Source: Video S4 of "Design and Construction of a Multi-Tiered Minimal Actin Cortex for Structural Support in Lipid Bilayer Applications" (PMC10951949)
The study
The authors build thin layers of actin filaments on artificial lipid bilayers in vitro, joining biotinylated filaments to biotinylated lipids through avidin-family linkers, and test how linker type, charge and salt affect assembly. No cells are present.

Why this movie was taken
It is one continuous fluid-exchange experiment in which the solution over a glass-supported bilayer is alternated between low and high salt (KCl). The linker is avidin, which is positively charged and glycosylated; actin is negatively charged at pH 7.5. Filaments are phalloidin-stabilised, pre-polymerised rabbit skeletal muscle actin, partly rhodamine-labelled (red); lipid and linker are not described as labelled here. Single panel, TIRF illumination, which excites only about 500 nm above the glass, so filaments farther away are not well seen. Printed labels give the clock, the KCl concentration and the authors' term for the charge condition. The printed clock runs from 15 s to 25 min. Scale bar 10 µm. The exact biotin percentage and filament dose are not stated for this movie.

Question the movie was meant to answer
Does the salt concentration affect the actin filaments seen at the avidin-coated bilayer, and if so how, when, and is any change reversible?

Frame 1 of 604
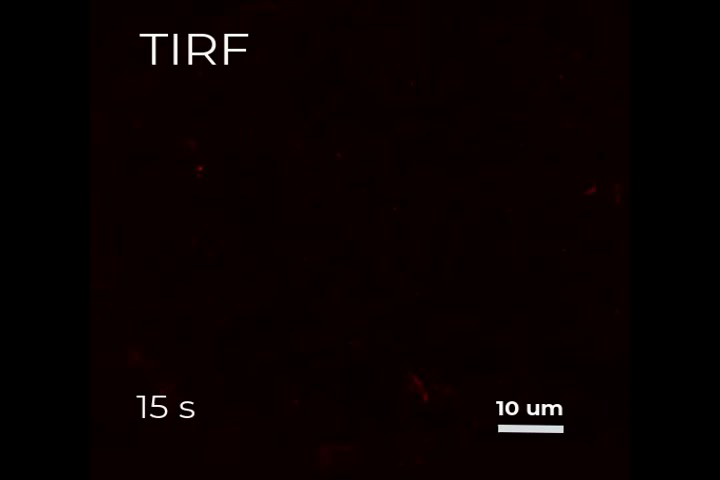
The system is a stripped-down model of the cell cortex, with no cells, motors or crosslinkers. A fluid lipid bilayer lies on glass, biotinylated lipids in it hold avidin, and avidin's spare sites can capture biotinylated actin filaments. Phalloidin locks these filaments against disassembly, so rhodamine-actin appearing or vanishing should mostly report filaments arriving at or leaving the surface, rather than polymerising or falling apart. Two attractions can act here: the specific, nearly irreversible and largely salt-insensitive biotin–avidin bond, and the electrostatic pull between positively charged avidin and negatively charged actin, which dissolved ions screen. Alternating low and high KCl tests how much the second controls whether filaments reach and stay at the membrane.

At 15 s the membrane is almost bare of actin. Only a few rhodamine-labelled specks and short fragments lie within the roughly 500 nm TIRF layer, some blurred, which probably means they are a little above the surface or moving; no filament network is present. Filaments may be floating unseen in the solution above, or few may have been delivered yet, and this frame cannot separate the two. No KCl label is printed, so the sparse state cannot yet be attributed to salt.

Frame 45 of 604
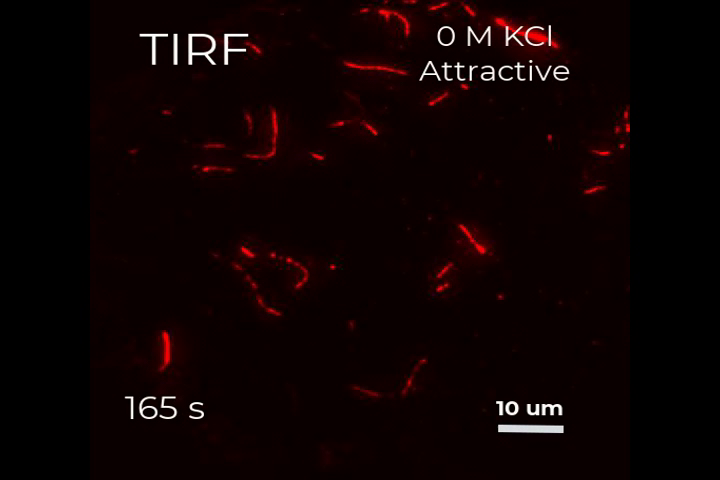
At 0 M KCl, which the authors label attractive, the avidin-coated bilayer is capturing actin filaments from solution, and capture is still under way at 165 s. Filaments accumulate one after another over about two minutes, and most that land stay put: one short piece that arrived by 60 s holds its position and angle afterwards.

Several filaments seem to settle progressively from a first contact. One goes from about 3 µm visible at 105 s to about 10 µm at 135 s, and a bright spot beside a pair of short filaments becomes a rod. Probably one segment binds and neighbouring segments are then pulled into the TIRF layer; polymerisation is less likely for phalloidin-stabilised filaments without KCl. Hooks and a near right-angle bend persist in these stiff polymers, suggesting several attachment points. The brightest rods may be bundles.

With little salt to screen charge, avidin probably draws actin in, but biotin bonds could also do the holding; high salt has yet to test this.

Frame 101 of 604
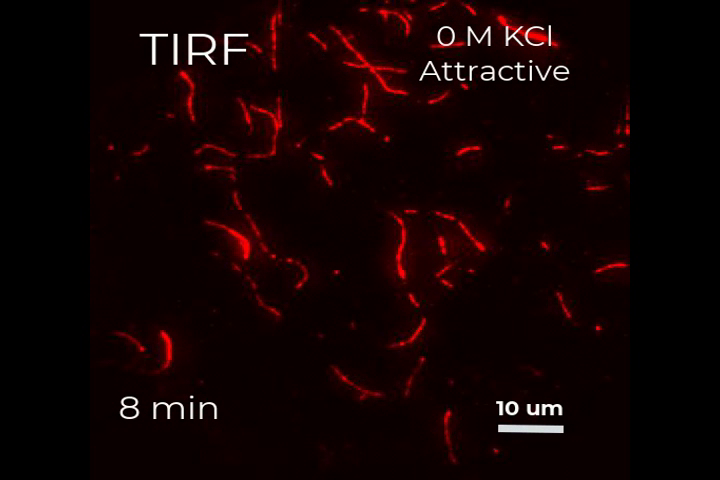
Filament capture at 0 M KCl continues without saturating: by 8 min many more filaments lie on the avidin-coated bilayer, and nearly all those bound at 165 s are still there. Arrival far exceeds loss, so the surface acts as an almost one-way trap. The larger visible jumps after 315 s do not mean faster binding, because the clock then advances in one-minute steps; the area covered by filaments grows at about the same rate per minute as before.

Progressive settling now has stronger support. The beaded filament keeps its loop in place while its visible length extends roughly 10 µm from one end over several minutes, probably as successive segments zip down. Another filament first shows as a short stub beside a long one and later crosses it fully. The right-angled filament keeps its base while its upper arm bends sideways by 225 s and then holds, as if a loose, thermally fluctuating arm was pinned in a curve.

Avidin's charge and biotin bonds could both be holding these filaments; without a salt change, they cannot be separated.

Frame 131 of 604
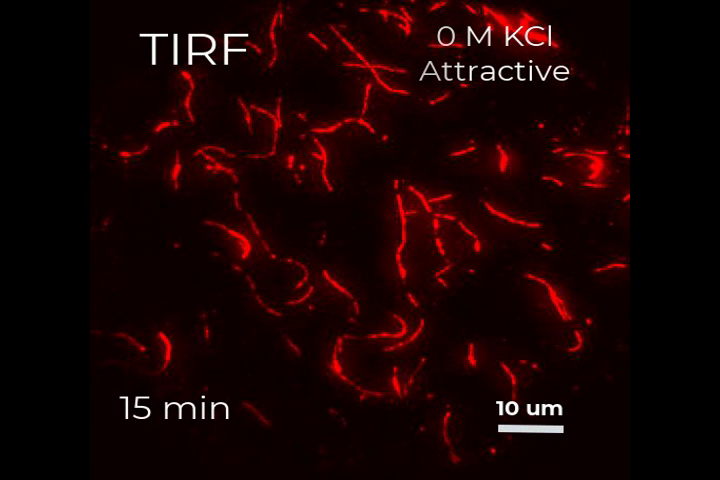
The avidin-coated bilayer goes on trapping actin at 0 M KCl and is still not saturated at 15 min. Capture is uneven: only modest additions appear from 8 to about 12 min, then many filaments arrive, most between the 13 and 15 min labels, including a new filament about 8 µm long and several hooked ones. The late surge may mean more filaments reached the surface, through mixing or fresh delivery, rather than stronger attraction, since the printed salt has not changed.

Nearly all earlier filaments remain, but being bound does not make them rigidly fixed. In the central group, one filament's bent upper end straightens and lengthens by 10 min, and a short rod lengthens upward across its neighbour by 13 min. The arched filament, by contrast, keeps its curve exactly and gains about 3 µm of brighter length at one end by 15 min, either a raised tail drawn down or a newcomer landing end to end with it. Probably loose segments keep fluctuating and re-pinning, while anchors in a fluid bilayer may also shift. Charge and biotin still cannot be separated.

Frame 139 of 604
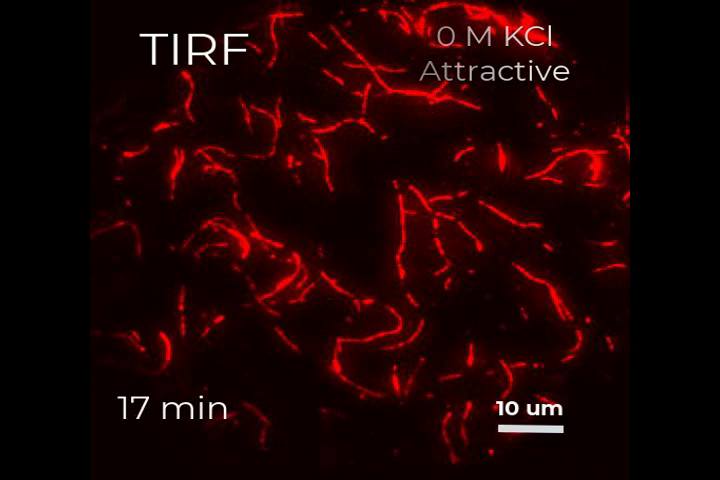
The avidin-coated bilayer is still gathering actin at 0 M KCl, and capture remains brisk from 15 to 17 min, with new filaments at both the 16 and 17 min labels and little visible loss. Binding sites are clearly not used up.

Many arrivals lie against filaments already bound. A bright rod crosses the beaded filament's loop by 16 min, and the loop's rounded outline is distorted. By 17 min a filament roughly 14 µm long runs from the end of one of the crossed filaments through a short piece that had been V-shaped at 16 min, while the central area stays nearly bare. Chance overlap, uneven avidin, or bridging between biotinylated filaments by avidin could explain this clustering.

Bound filaments still adjust: the central hook opens and extends at its free end, and a short straight rod becomes curved, consistent with loosely held segments re-pinning. High salt has yet to test what holds them.

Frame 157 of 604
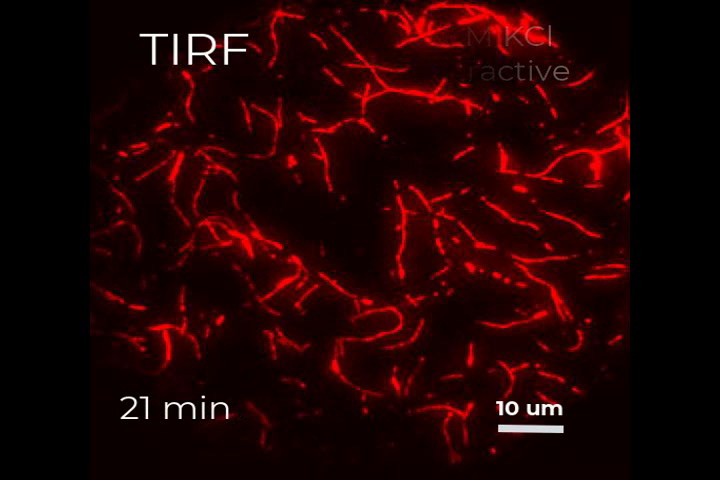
The avidin-coated bilayer keeps capturing actin from 17 to 21 min with little visible loss, so after 21 minutes it is still not full. A filament about 9 µm long is bound beside the central group by 18 min, and between the 20 and 21 min labels two more of about 10 µm settle nearby, one meeting the upper end of a filament already bound. The large central gap gains almost nothing, so capture remains patchy, perhaps because avidin is uneven there.

Held filaments are still gaining contacts. The arched filament becomes continuous with a branch beyond it by 19 min, and a short upright rod acquires a foot by 20 min, through further zipping down or a new filament landing against it. A row of bright spots, extended by 21 min, could be fragments or one filament seen only where it is densely labelled or close to the surface.

The 0 M KCl label is fading, but no new concentration is printed and no release is visible, so the salt test has not visibly begun.

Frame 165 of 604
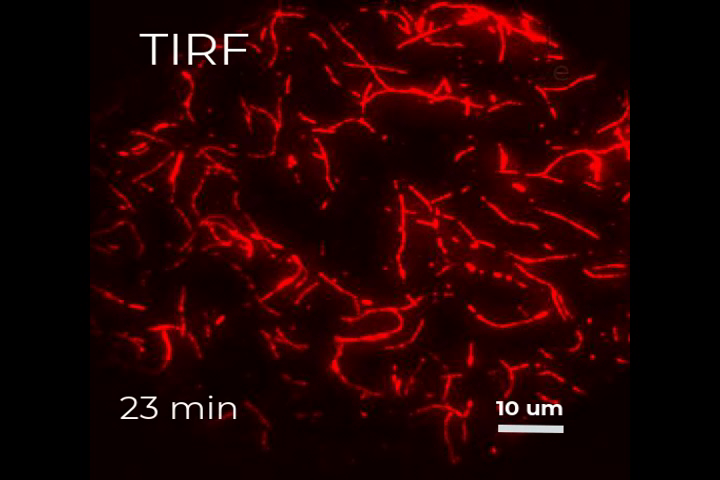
The avidin-coated bilayer is still taking up actin from 21 to 23 min, but the gains are modest and most of the bound network stays in place. New pieces appear by 22 min, including a short filament lying across the beaded strand in the central group, and the large gap still gains almost nothing.

Much of the change is in filaments already held. The curved filament on the right side gains about 3 µm at its free end by 22 min and keeps that shape at 23 min, as expected if a raised end has been pulled down and pinned. The loop's lower arm brightens along its length by 23 min, probably because a second filament has landed beside it or the segment has moved closer to the glass. A rod beside the long upper filament gains a second leg, forming a peak.

The 0 M KCl label has almost vanished with no replacement, and there is no release to suggest that high salt has acted on this surface.

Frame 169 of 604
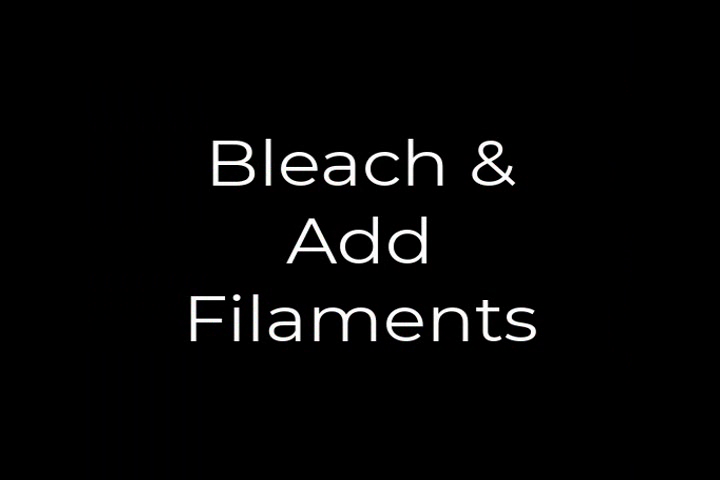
The actin network bound at 23 min does not visibly change before a title card, "Bleach & Add Filaments", replaces the view, so this first capture phase ends with the filaments still held and no release seen.

The card announces a reset of what can be seen, not necessarily of the surface. Bleaching destroys rhodamine's fluorescence but should leave most phalloidin-stabilised filaments attached and dark, still occupying avidin sites. Freshly added, unbleached filaments would then stand out, so the next phase should mainly report new arrivals. A darker membrane afterwards must not be read as salt-driven detachment, and any loss of bleached filaments would go unseen. Intense light can also damage or sever actin, a possible side effect not shown here.

The card gives no KCl concentration. If salt is raised next, poor capture would suggest screening of the avidin–actin attraction, though the hidden filaments could also block sites, so a return to low salt would be the key control.

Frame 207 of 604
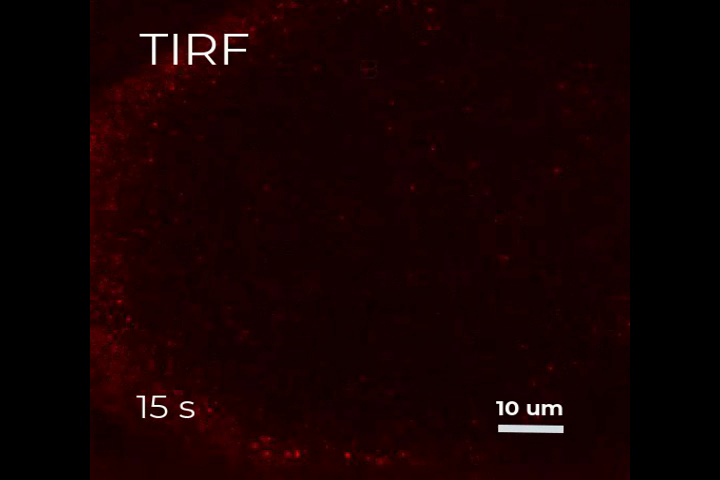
The membrane enters a second phase, with its clock reset to 15 s, and the filaments of the first network can no longer be made out, as expected if bleaching silenced their rhodamine. Only scattered specks remain in the central region. A curved band of grainier signal lies along the left and lower margins. It may mark the edge of the bleached area, but its grains do not trace the filaments that lay there at 23 min, so they cannot be counted as survivors of the first network; fragments or newcomers would look the same.

Bleaching explains the fading without any actin leaving, so the old filaments may still be attached but dark. Detachment during the fluid exchange would look identical, however, and this view cannot tell the two apart.

Whether added filaments are already near the surface is unclear, and no KCl value is printed. The dim signal also seems to be displayed more strongly than in the first phase, so brightness should not be compared across the card. This is best treated as the new baseline: filaments appearing in the dark centre would report fresh capture, despite sites possibly occupied by hidden actin.

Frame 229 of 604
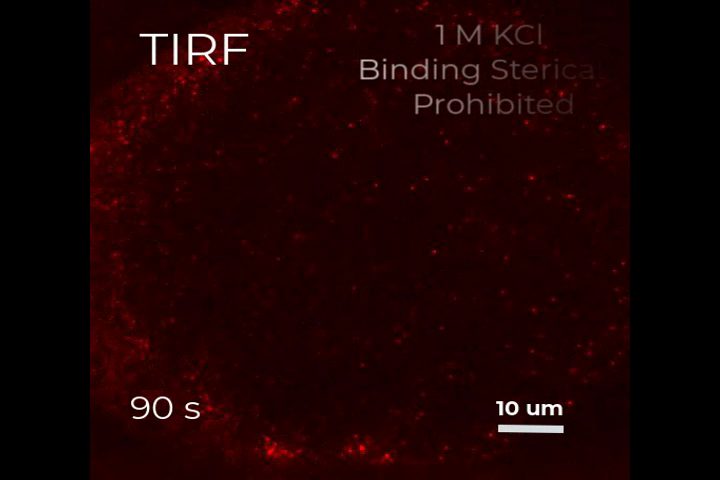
At 1 M KCl the avidin-coated membrane is meeting actin but barely holding it. Rhodamine-actin specks become several times more numerous in the bleached centre between 15 and 90 s, yet only about one in six recurs in the same place at the next clock time, and none settles into a filament. Added actin, perhaps fragments or raised parts of filaments, is therefore probably visiting the TIRF layer and leaving again. A speck or two stay put throughout, so occasional attachment, or a leftover, is possible. At 0 M KCl, by contrast, filaments were landing and staying by 60 s.

This much KCl shrinks the reach of charge to about 0.3 nm, so avidin should no longer pull actin in. The authors' label, "Binding Sterically Prohibited", suggests that something bulky, probably avidin's sugar chains, then keeps biotin from reaching its pocket. Slow delivery or sites occupied by bleached filaments could also limit capture. The grains of the margin change places as well, so they say nothing firm about whether high salt strips off bound actin.

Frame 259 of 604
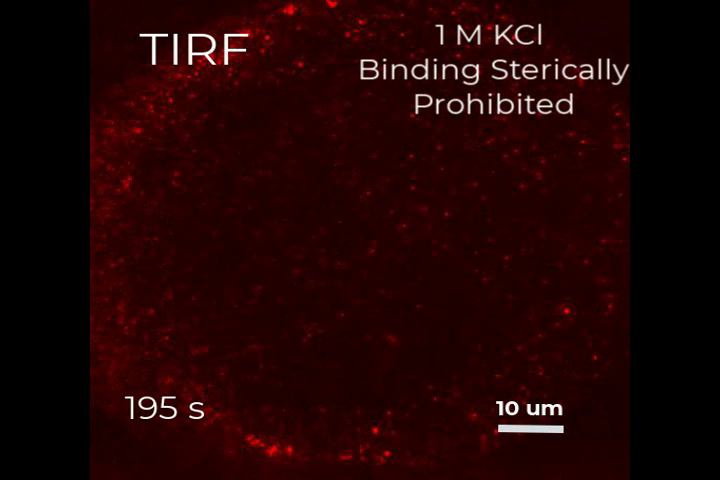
At 1 M KCl the avidin-coated membrane still builds no filament network by 195 s, although actin keeps appearing near it. Rhodamine-actin specks stay numerous, and a little more so by 195 s, but most are replaced by specks elsewhere at successive clock times, and none lengthens into a filament: nothing longer than about 3 µm is seen. The views at 165 and 180 s look like the same image, so the apparent stillness between them is not evidence of binding. At 0 M KCl, several filaments of 4–9 µm were already held by 165 s, so the contrast now holds at matched times.

Actin is evidently reaching the TIRF layer, which weakens simple lack of delivery as the explanation, though the specks may be fragments rather than the long filaments. Visits from solution are not the only way to read the turnover: a fragment tethered to a few lipids could drift several micrometres through the fluid bilayer in 15 s. Bleached filaments occupying sites also remain possible. The fate of the first network cannot be read from the margin, whose grains come and go like those in the centre.

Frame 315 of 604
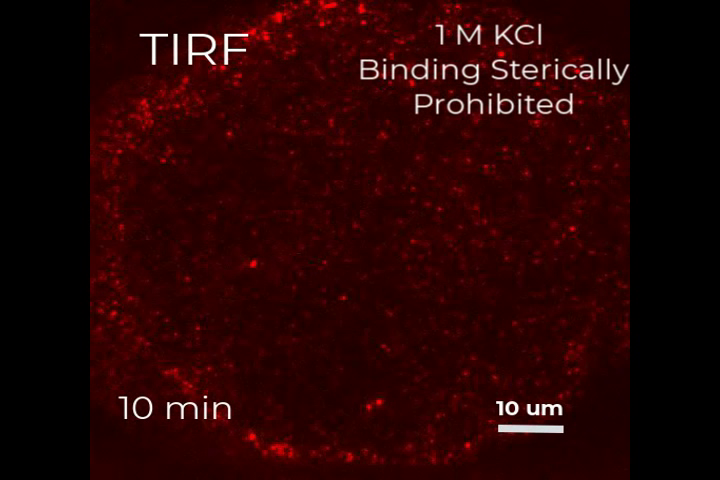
At 1 M KCl the avidin-coated membrane still fails to build an actin network after 10 min, although actin keeps visiting it. Rhodamine-actin specks become somewhat denser, especially after 300 s, yet most change position between clock times and none exceeds about 3 µm. At 0 M KCl, many long filaments were held by 8 min, so slow capture is now a weak explanation.

Attachment is rare rather than impossible. One speck in the upper left of the bleached area stays within about 1–2 µm from 255 s to 10 min, and a brighter one left of centre is in place at both 9 and 10 min; each is probably a fragment caught by biotin–avidin or stuck at a bilayer defect. Such fragments do not recruit neighbouring segments, consistent with charge attraction being needed to zip filaments down. Bleached filaments blocking sites remain possible.

Specks along the margin also rearrange, and by 10 min they form a more complete rim, so newcomers probably contribute to it.

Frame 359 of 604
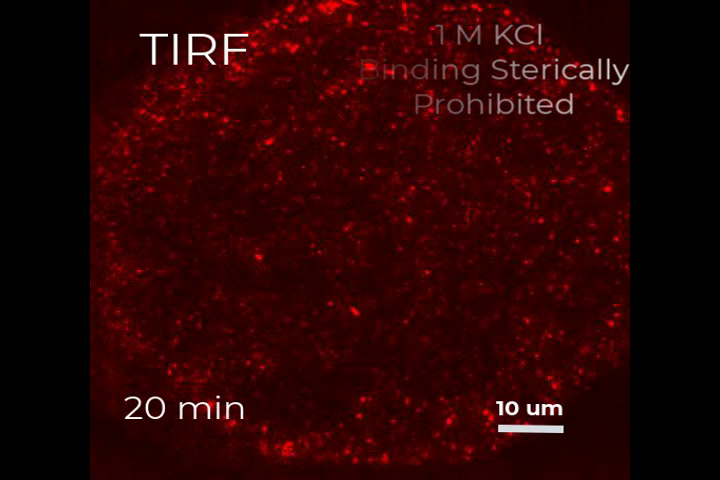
At 1 M KCl the avidin-coated membrane still holds no filament network after 20 min, while at 0 M KCl long filaments were already held within 3 min. Rhodamine-actin specks grow more numerous across the bleached area, most clearly from about 15 min, but most still change places between clock times, so more actin is near the surface without being laid down along its length.

Rare attachments last. The upper-left speck remains within about 1–2 µm through 20 min, another nearby holds its place from 15 to 20 min, and so does the bright one left of centre; a pair near the lower margin persists from 10 to 17 min. None lengthens into a filament. Probably a few points are caught by biotin–avidin or bilayer defects, but neighbouring segments are not drawn down.

The area beyond the speckled rim is dark all round. The same round field with dark surroundings appears in another movie of this study, so the rim most probably marks the limit of the lit area rather than an edge in the membrane. The salt label is fading with no replacement, so reversibility is untested.

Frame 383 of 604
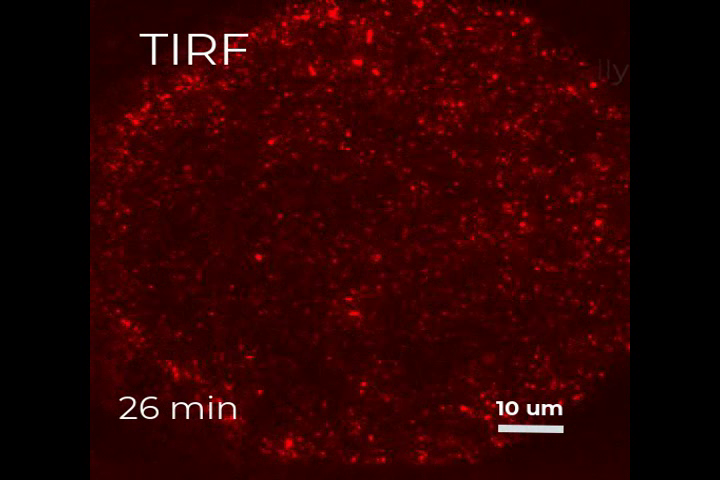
At 1 M KCl the avidin-coated membrane still lays down no actin network through 26 min, longer than the whole 0 M capture phase. Rhodamine-actin specks become only modestly denser, mainly across the upper and right parts of the surface, and most are short-lived visitors: a bright speck at 23 min in the right half, for example, is gone from that place at 24 min.

A few attachments are long-lived. Two specks left of and below the centre, the one in the upper left that was in place by 15 min, and a cluster at the lower margin all persist to 26 min without growing into filaments. Fragments held only by a few lipids should wander in a fluid bilayer, so these fixed points are more probably stuck at defects or on immobile, bleached filaments than simply biotin-tethered. More of the lasting specks than chance predicts sit where a filament lay in the first phase, a weak hint from few specks; the visitors as a whole do not follow the old network.

Prolonged exposure thus fails to overcome the block, consistent with avidin's pockets staying hard to reach once its charge is screened. Only a return to low salt can exclude a surface blocked by hidden filaments.

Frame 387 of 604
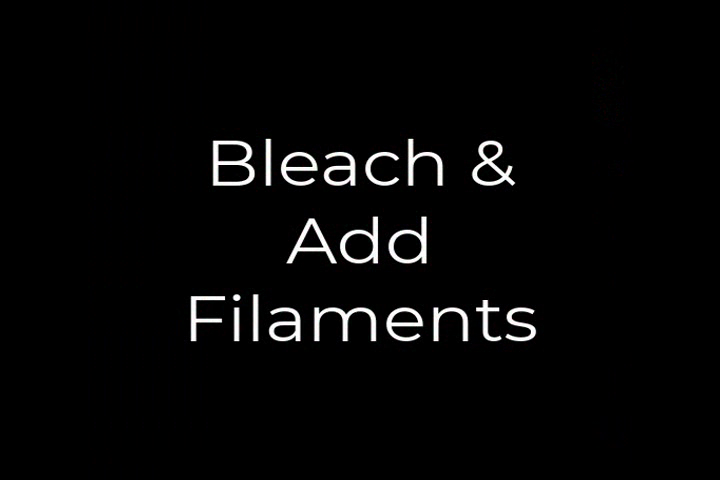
The high-salt phase ends with the avidin-coated membrane still unable to hold an actin network: nothing visibly changes at 26 min before a second "Bleach & Add Filaments" card replaces the view. At 1 M KCl, rhodamine-actin stayed as specks to the end, whereas the 0 M phase ended with many long filaments bound.

The card announces the same reset as before, so the few lasting specks should go dark and new signal should mainly report fresh capture. It names no salt concentration. If KCl is now lowered and long filaments settle again, the avidin must have stayed functional and accessible, so neither hidden actin nor permanent damage from salt would explain the 1 M failure. Unbleached actin left in solution could also land, so recovery would show restored binding without proving which batch bound. Continued failure would be harder to read, since repeated bleaching might have damaged the surface.

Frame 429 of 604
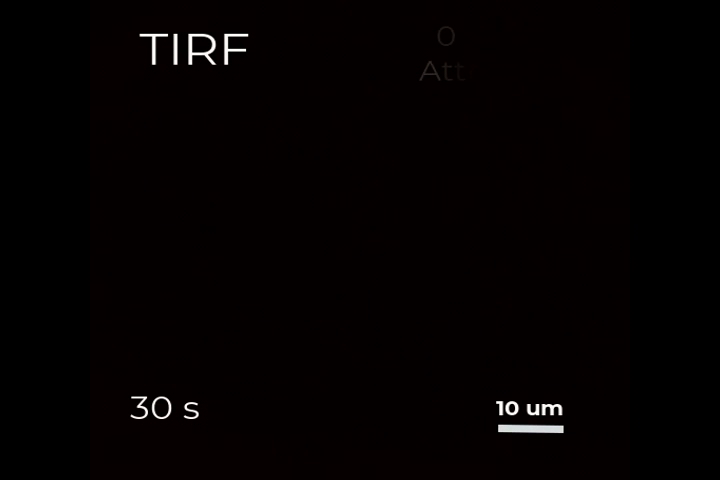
The avidin-coated membrane begins a third phase with no detectable actin on it. At 30 s no rhodamine-labelled filaments or lasting specks can be made out, and the grainy margin has sunk to a barely detectable trace. The incoming label, a "0" and the start of "Attractive", indicates a return to 0 M KCl, which should let avidin's positive charge attract actin again.

The blank surface does not show that lowering salt released actin, because bleaching came in between and silenced dye would look the same. Fluid exchange may also have removed the short-lived visitors. Weak signal is displayed far more faintly here than in the 1 M phase, so dim specks of the kind seen there would be lost. Added filaments have probably not yet reached the TIRF layer in visible numbers. That is not a failure to bind: in the first 0 M phase, capture took minutes. This dark state is a clean baseline for bright filaments, so long ones that now settle and stay would be evidence for reversibility.

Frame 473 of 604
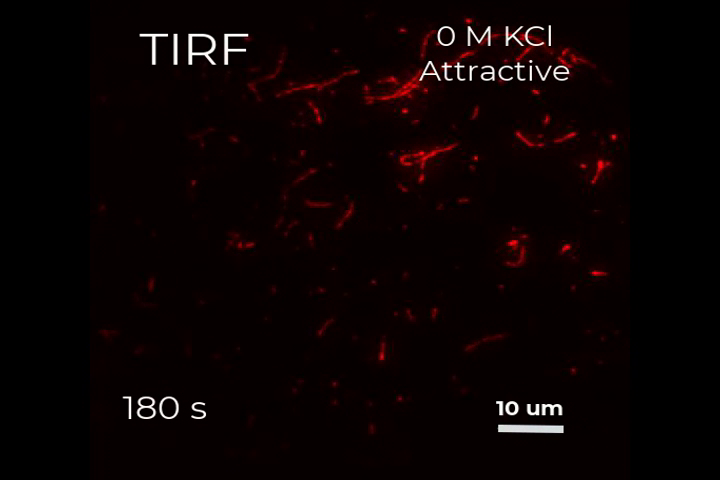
Returning to 0 M KCl restores actin capture, so the high-salt block is reversible. A branched or looped structure about 9 µm long is already on the avidin-coated membrane by 45 s and holds its place through 180 s. Long filaments settle near the upper edge by 105 s and stay, and a shallow arc about 10 µm across is newly captured by 180 s. At 1 M, no such filaments had settled even after 26 min.

Avidin must therefore still be functional and reachable, which argues against permanent salt damage or bleached filaments blocking the surface. Most probably, avidin's unscreened positive charge again draws actin close enough, and along enough of its length, for biotin to find its pockets. A fresh batch with longer filaments could contribute.

Not every piece is pinned along its length: one short fragment changes angle between 120 and 180 s while staying roughly in place, probably pivoting on few attachments.

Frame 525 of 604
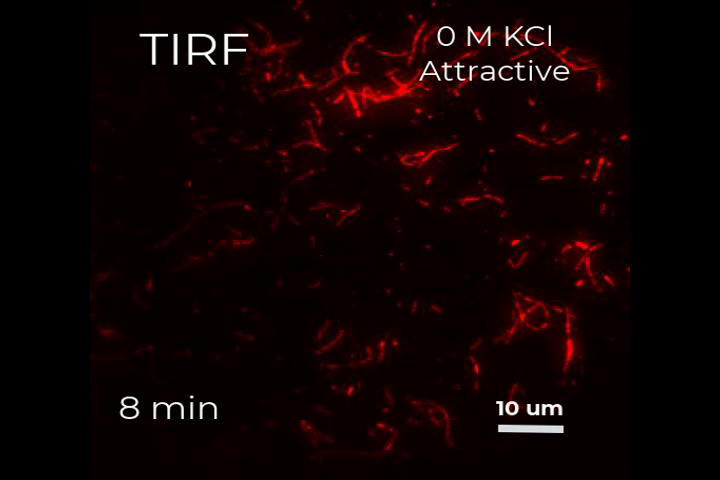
Back at 0 M KCl, the avidin-coated membrane keeps trapping actin, so restored capture is sustained rather than a brief burst. Gains are modest to 240 s, then filaments settle in the central and lower regions by 6 min. The largest uptake falls between the 6 and 8 min labels: a dense comb of bright rods joins filaments already held near the upper edge, and a looped tangle and an upright rod about 10 µm long appear on the right. Whole clusters arriving within this interval suggest preformed bundles or tangles, though avidin bridging biotinylated filaments could also gather them.

Holding is strong but incomplete. The branched structure and shallow arc remain, while a newly landed straight filament becomes arched. Another, about 6 µm long, opens a gap by 255 s, and the piece beyond the gap turns by 285 s while the other stays near its place. It has probably broken, or its middle has lifted out of the TIRF layer; phalloidin opposes simple depolymerisation, and illumination damage is possible.

This confirms reversible capture; whether high salt releases bound filaments remains untested, because bleaching hid the first network.

